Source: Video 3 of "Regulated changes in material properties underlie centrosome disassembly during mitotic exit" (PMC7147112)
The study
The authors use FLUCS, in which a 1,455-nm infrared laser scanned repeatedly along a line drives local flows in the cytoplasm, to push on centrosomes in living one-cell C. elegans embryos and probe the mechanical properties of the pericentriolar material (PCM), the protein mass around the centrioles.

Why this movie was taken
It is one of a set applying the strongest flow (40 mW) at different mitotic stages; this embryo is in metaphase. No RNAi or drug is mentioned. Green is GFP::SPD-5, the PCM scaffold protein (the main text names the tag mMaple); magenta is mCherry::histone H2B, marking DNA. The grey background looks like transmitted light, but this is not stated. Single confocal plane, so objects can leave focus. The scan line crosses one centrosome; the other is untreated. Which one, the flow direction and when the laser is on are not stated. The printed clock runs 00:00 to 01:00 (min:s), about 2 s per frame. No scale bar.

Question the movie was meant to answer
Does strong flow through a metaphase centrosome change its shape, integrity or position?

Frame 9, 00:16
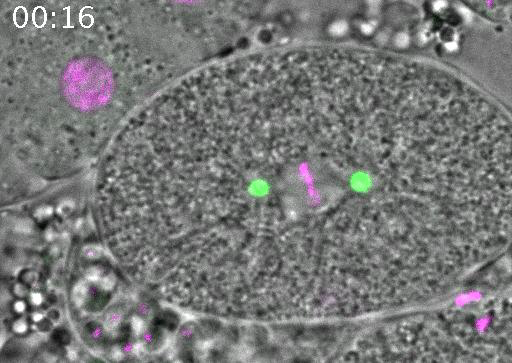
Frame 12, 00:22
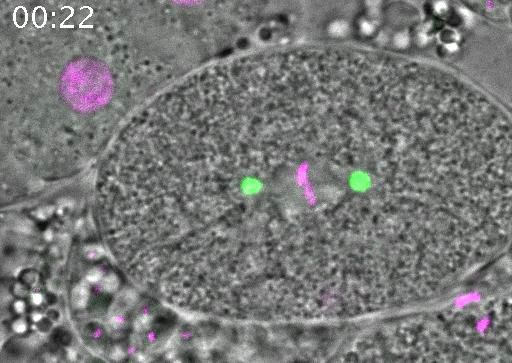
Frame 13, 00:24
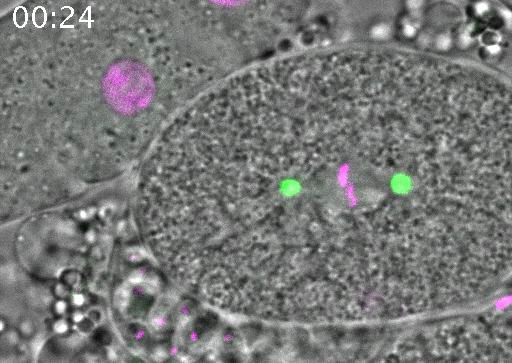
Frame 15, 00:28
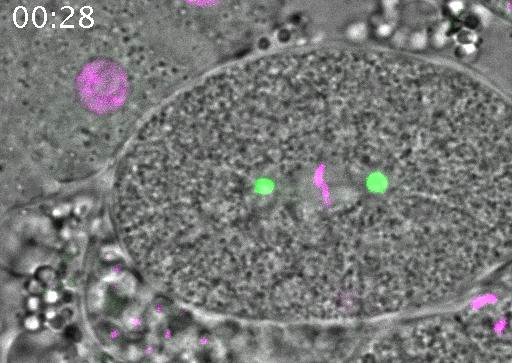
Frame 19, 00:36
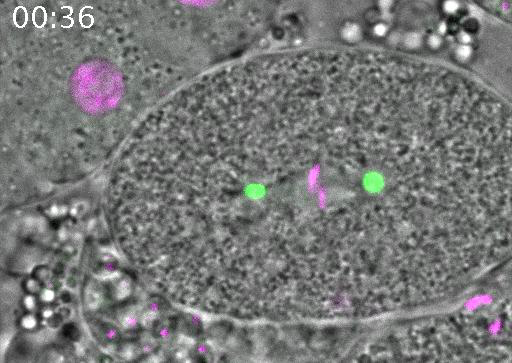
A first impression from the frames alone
The lengthening is shared unequally: the treated-side half-spindle yields far more than the partner side. Seen: the poles start almost equally far from the plate. By the end the displaced pole's distance has grown by about two thirds and the partner's by about a quarter, while H2B stays one plate. Established: a force passed through two equal links in series should stretch both equally. Inference: the chromosomes are held by something besides the two poles (drag or anchorage in the surrounding cytoplasm or spindle matrix), or the treated half-spindle has become softer through local heating, microtubule loss or sliding. Pole displacement under FLUCS would then report spindle mechanics as well as PCM strength.

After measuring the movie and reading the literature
A flow-hit spindle pole separates from its chromosomes
In one worm embryo, driving cytoplasm across one end of the chromosome-dividing spindle was followed by that end moving away from the chromosomes, with the gap coming to look like ordinary cytoplasm, which fits the authors' own brief statement that the flow can detach the pole.

What could not be tested comes first. There is one trackable metaphase movie, no tubulin label, no z-stack, no heat-only metaphase images and only about 10 s before flow. Cause and mechanism stay inferred.

The observation is real in that embryo (1 of 1). Pole-to-plate distance grows from 49.5 to 80.9 px on the left and 49.0 to 62.9 px on the right, +63% and +28%; using the plate's line gives the same asymmetry. Stage jumps cancel in these distances. Relative to the eggshell, the treated pole moves 43 px toward the left cortex, the plate follows by about 12, and the partner stays within error.

The proposed mechanics need changing. Fig. 1F marks flow as vertical, through the left pole and across the spindle, from about 10 s. It is not a simple pull through two links in series. Established knowledge says astral microtubules pull poles toward the cortex; cross-flow probably weakens the pole's attachment and lets that pull win. The paper says in one sentence that flow could detach the centrosome and move it to the cortex, citing this movie. It does not measure the halves in what I read.

The transmitted-light picture favours detachment. Beside the treated pole, texture goes from about 0.5 of the cytoplasmic value to 0.81-1.06 from frame 20; beside the partner it ends at 0.53-0.70. Against this, the left texture had a brief earlier rise, the intact right side began at 0.75-0.83, and focus drifts. The plate follows the pole less later than earlier, but still follows, so some link may persist; the early step is close to the landmark error of up to 5 px.

Comparisons are thin and mixed. With reduced cortical pulling, one gpr-1/2(RNAi) panel gives about +32% and +20% by eye: smaller, but still asymmetric. In V6 and V4 the centrosome splits, and the inner piece does not move away from the chromosomes; this speaks weakly against softening by heat because stages differ. V2 loses its DNA from focus. So 0 of 5 other movies repeats or refutes the finding.

The literature makes a breakable link plausible: most chromosome-attached microtubules here do not reach the pole. Anaphase work documents tension and asymmetry, not this case.

Judgement: asymmetry confirmed; progressive detachment is likeliest (65%), a softened but connected half remains possible (22%), and special chromosome anchorage is not needed, though drag is not excluded. Since the source paper already states detachment, novelty is low; only the numbers and timing in one embryo are left.

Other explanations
1. Still-connected but softened treated half-spindle (heat, microtubule loss, sliding): about 22%. For: the plate keeps following; asymmetry remains in the gpr-1/2(RNAi) panel; no heat-only metaphase images. Against: the clear zone next to the treated pole is lost. In V6 the inner piece stays about 65 px from the plate after the split (frames 12-15; the whole pole was 62 px at frame 1), and in V4 it goes from about 46 px at frame 10 to 42 at frame 16. This comparison is weak: other stages, V6 has only a few seconds of flow in metaphase, and normal anaphase movement may shorten V4. Microtubule loss also grades into detachment.
2. Plate held by drag or anchorage in cytoplasm or matrix: about 6% as main cause, some drag likely. For: the plate lags between the poles. Against: does not explain the change of gap texture. Equal sharing by two links in series is expected only without drag and with both links intact.
3. Focus, out-of-plane tilt or tracking artefact: about 4%. Two plate measures agree; tilting one half out of plane would shorten, not lengthen, its image, but a half initially tilted and then brought into plane could lengthen.
4. Natural elongation or anterior-posterior asymmetry: about 3%. Frames 1-5 are stable (98.2-99.3 px) and the change follows flow onset, but the no-flow baseline is only about 10 s.

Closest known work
PMC7147112 (opened; the nearest): same embryo, states detachment and movement to the cortex; does not quantify the two halves or plate motion in what I read. Left as new: only the numbers for the two halves, the plate's partial following, and the gap-texture change, in one embryo.
PMC5437269 (opened): in C. elegans metaphase, chromosomes connect to centrosomes mostly indirectly; half-spindle about 6.5 um. No force applied.
PMC12621997 (opened): zygote chromosome-to-pole distances, anterior-posterior asymmetry and tension from cortical pulling; anaphase, no flow.
PMC7117910 (abstract only): microneedle pulling shows reinforcement near chromosomes in mammalian spindles.
PMC4536468 (abstract only): plate offset and recentring; different cause.

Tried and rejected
Green trail between pole and plate as a marker of attachment: blocky compression, unusable. V2 halves: DNA leaves focus. Absolute scale: none in the movie. Texture as proof of detachment: supportive only, since it varies with focus and the intact right side read 0.75-0.83 early. V6 and V4 as a clean test of softening: downgraded, different stage and the centrosome splits. gpr-1/2(RNAi) as a clean test of cortical pull: asymmetry is smaller but not absent, one panel read by eye. Equal-spring analysis: dropped, flow is perpendicular to the axis. The searches returned no paper on one-sided pulling of a C. elegans metaphase half-spindle; only three papers were opened, so this is not proof of absence.

